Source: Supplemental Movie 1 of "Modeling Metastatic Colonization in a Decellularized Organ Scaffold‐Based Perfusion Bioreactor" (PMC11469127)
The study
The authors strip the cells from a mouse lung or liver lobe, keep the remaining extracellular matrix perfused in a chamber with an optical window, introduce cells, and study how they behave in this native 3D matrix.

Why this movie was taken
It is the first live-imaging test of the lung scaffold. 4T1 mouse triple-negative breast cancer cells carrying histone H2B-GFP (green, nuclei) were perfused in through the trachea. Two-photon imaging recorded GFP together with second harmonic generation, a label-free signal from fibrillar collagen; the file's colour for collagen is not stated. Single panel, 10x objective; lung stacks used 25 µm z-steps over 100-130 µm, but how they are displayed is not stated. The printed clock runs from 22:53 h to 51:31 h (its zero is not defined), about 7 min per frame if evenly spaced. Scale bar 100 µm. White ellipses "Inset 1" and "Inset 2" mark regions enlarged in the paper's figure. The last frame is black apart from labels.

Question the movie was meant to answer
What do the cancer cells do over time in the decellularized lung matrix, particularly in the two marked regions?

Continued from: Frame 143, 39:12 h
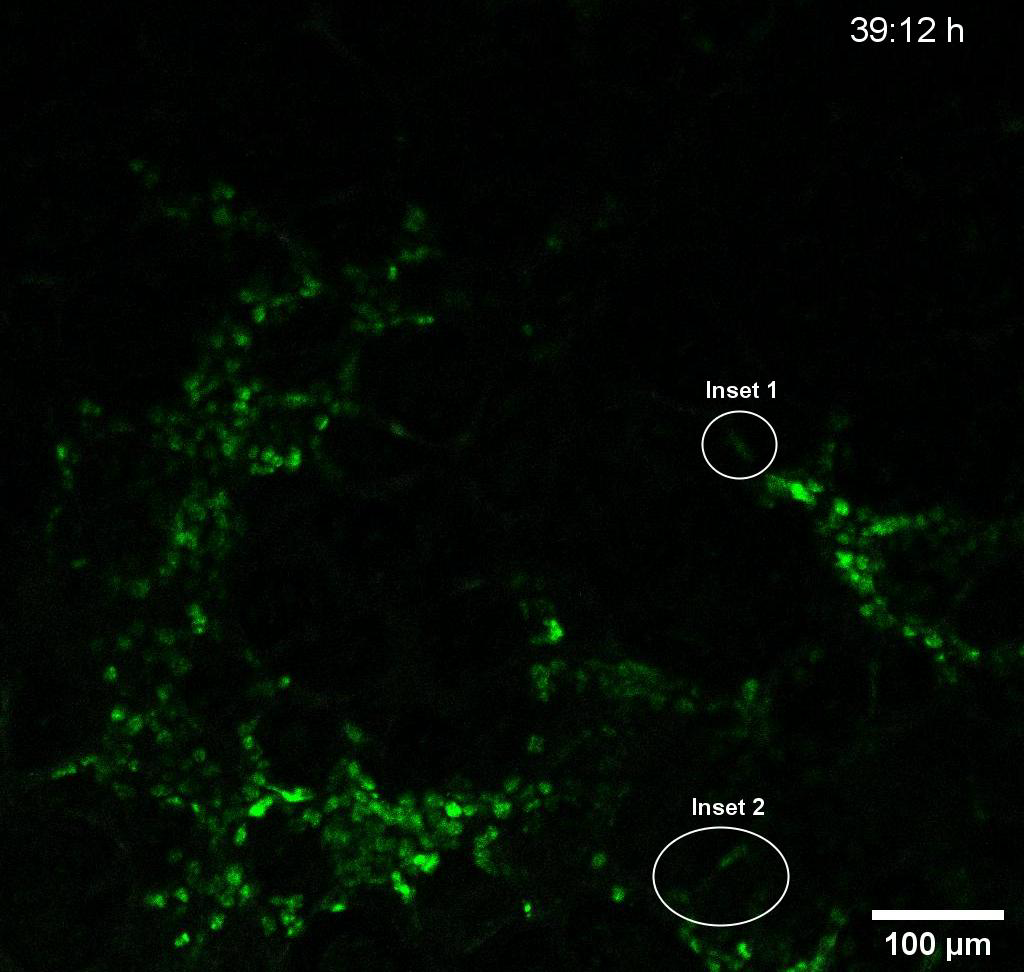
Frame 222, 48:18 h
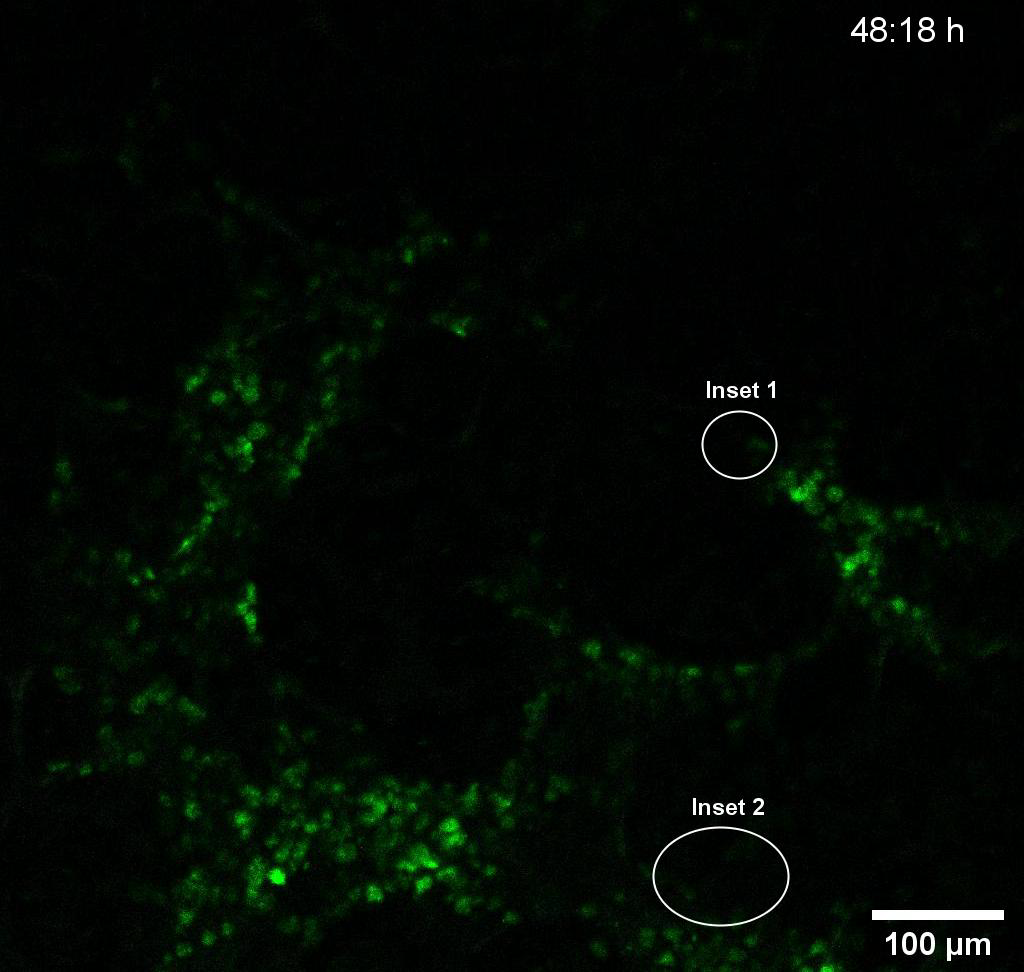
Over nine hours the 4T1 colony proliferates, spreads and fills space without leaving the lung's architecture. The clearest event is a division in Inset 1: its elongated nucleus rounded up by 40:22 h, became irregular, condensed chromatin at 41:10-41:31 h, and split at 41:44 h into two bars about 14 µm apart. Both daughters are still there as round nuclei an hour later, at several depths. They then lined up toward the adjoining cluster, and by 48:11 h what remains lies at the ellipse edge nearest it, so they seem to be joining it.

In Inset 2, one nucleus stretched out again from about 43 h along the path travelled earlier, reached the far side by about 45:39 h and faded from view; another stayed at the starting edge, hidden at 48:18 h by depth. If these are the two daughters, one repeated its mother's route.

At comparable depth, cells have crowded into the small airspace of the upper cluster, whose clear width fell from about 50 to 30 µm, and a nearly straight file now faces the large dark space. Beyond the centre, a chain curves for about 200 µm along a neighbouring rounded space. Cells have also entered the formerly empty far margin, from a few nuclei to more than twenty. Nuclei at the collagen-mesh level rose by about 15%, while the matrix beneath the lower cluster shifted about 5 µm after 45 h, by traction or passive movement. Collagen fibres persisted, so their absence now is not degradation.

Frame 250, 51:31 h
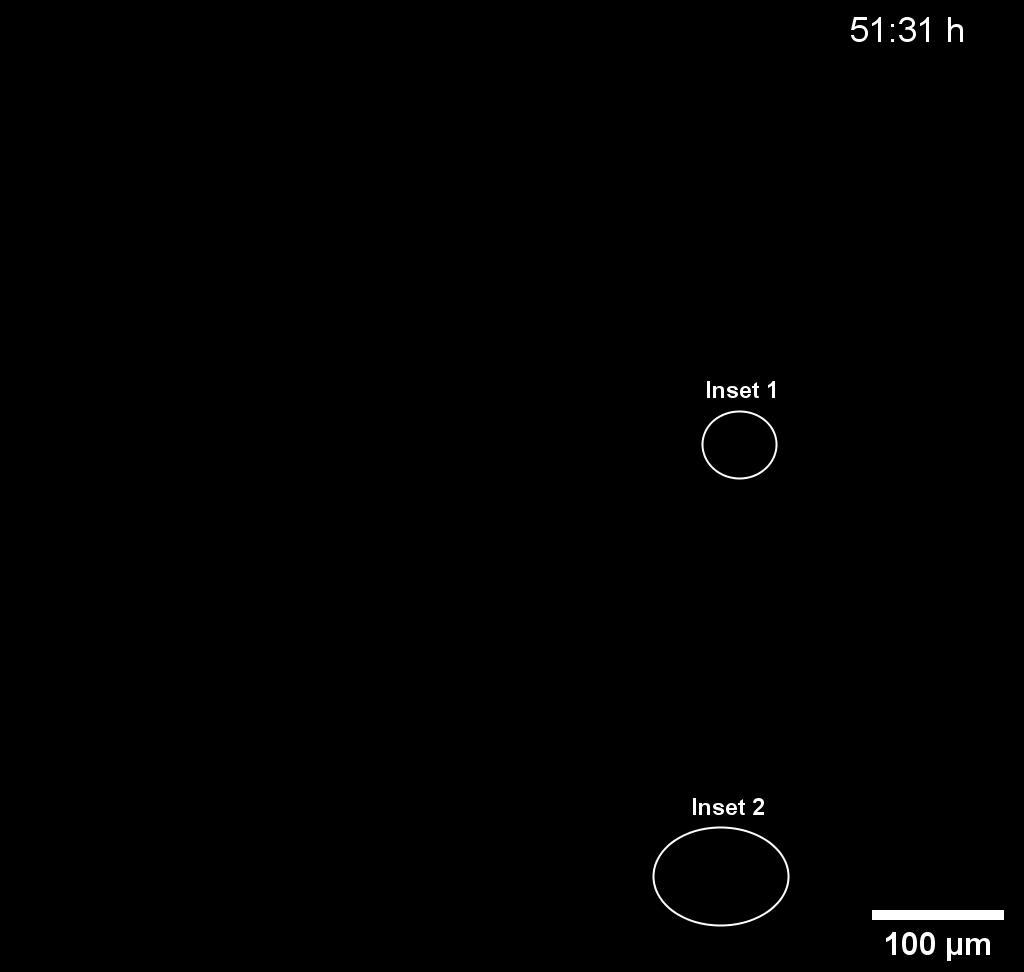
The 4T1 colony is still established and denser in the matrix at the last informative view, 51:24 h, when bright, intact nuclei occupy the clusters and the curved chain. At 51:31 h nuclei and matrix vanish together within one interval, which signifies missing image data, not cell death or detachment.

Since 48:18 h the colony has mostly held its layout while continuing to fill in. Near the collagen mesh, the upper cluster is a dense band of nuclei; deeper, its cells still form a file beside the large space, which fibres span at mesh level. The small airspace inside this cluster is now reduced to a gap of about 25 µm, so cells several layers thick appear to be occupying a lumen they once lined. A file of nuclei also sits along the rounded space near the centre, and more cells occupy the far margin.

In Inset 2 a stretched nucleus remains at the cluster-side edge, probably the daughter that stayed. Inset 1 is vacated from about 48:45 h, with nuclei packed at its edge nearest the cluster, consistent with its cells having moved into the cluster.

Overall, the scaffold supports attachment, migration, division and a gain in cell number, though how much of the gain is growth and how much is entry from outside the field is not resolved.

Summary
4T1 cells delivered through the trachea colonised the matrix of a decellularised mouse lung. From 22:53 h they lined the walls of alveolus-sized and larger spaces as chains and clusters, which suggests that the preserved architecture sets where they live. They then migrated, divided and became denser, and the colony was still established at 51:24 h. The black frame at 51:31 h is missing data.

Nuclei and collagen brighten and fade together about every 11 frames (76 min by the clock), 22 times, rising and falling at similar pace. The imaged depth therefore swings regularly to and fro; an up-and-down scan or a cyclic drift would both fit. Cells are compared fairly only at matched depth.

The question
The cells move, divide and increase. In Inset 2 a stretched nucleus slid about 50 µm to the far edge by 28:17 h (roughly 20 µm/h), rested for five hours, and returned along the same line by 38:24 h (roughly 9 µm/h). There it most likely divided, and from about 43 h one nucleus went out again. In Inset 1 an elongated nucleus pivoted, rounded up and split at 41:44 h; its two daughters then moved toward the neighbouring cluster, and the inset was empty from about 48:45 h.

At the collagen-mesh level, counted nuclei rose steadily from about 250 to 450 between 23:41 and 50:15 h. Merging all depths of each cycle gives about a 1.4-fold rise, an underestimate where nuclei overlap; the deepest level alone shows none. Collagen signal at the mesh stayed nearly constant, so detection did not simply improve. Some cells entered across the field margin, but the rise persists without that region. Division contributes, but its share is not measured. Invasion through collagen is not established.

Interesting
1. One path in Inset 2 is used repeatedly: out, back, and out again after a probable division. A fibre or wall groove may guide cells without fixing direction. Confidence: high for the first round trip, moderate for the repeat, low for the cause. Test: photoconvert single nuclei and image the matrix at higher resolution.

2. Cells first line spaces, then fill them. The small airspace in the upper cluster narrows from about 55 to 25 µm, and the group above Inset 2 advances roughly 20 µm to form a file along a rounded space, only 2-3 µm of it explained by matrix shift. Division, crowding or collective spreading could do this. Confidence: moderate. Test: membrane label and tracked stacks, with and without blocking proliferation.

3. The matrix is mostly stable but not everywhere. Most of the upper and central mesh stays within about 2 µm throughout, yet beneath the lower cluster it shifts about 8 µm sideways, mainly between 45 and 48 h. Cell traction is possible; flow or settling of the scaffold is equally so. Confidence: high for the shift, low for the cause. Test: repeat with myosin inhibition and with cell-free scaffolds under the same perfusion.

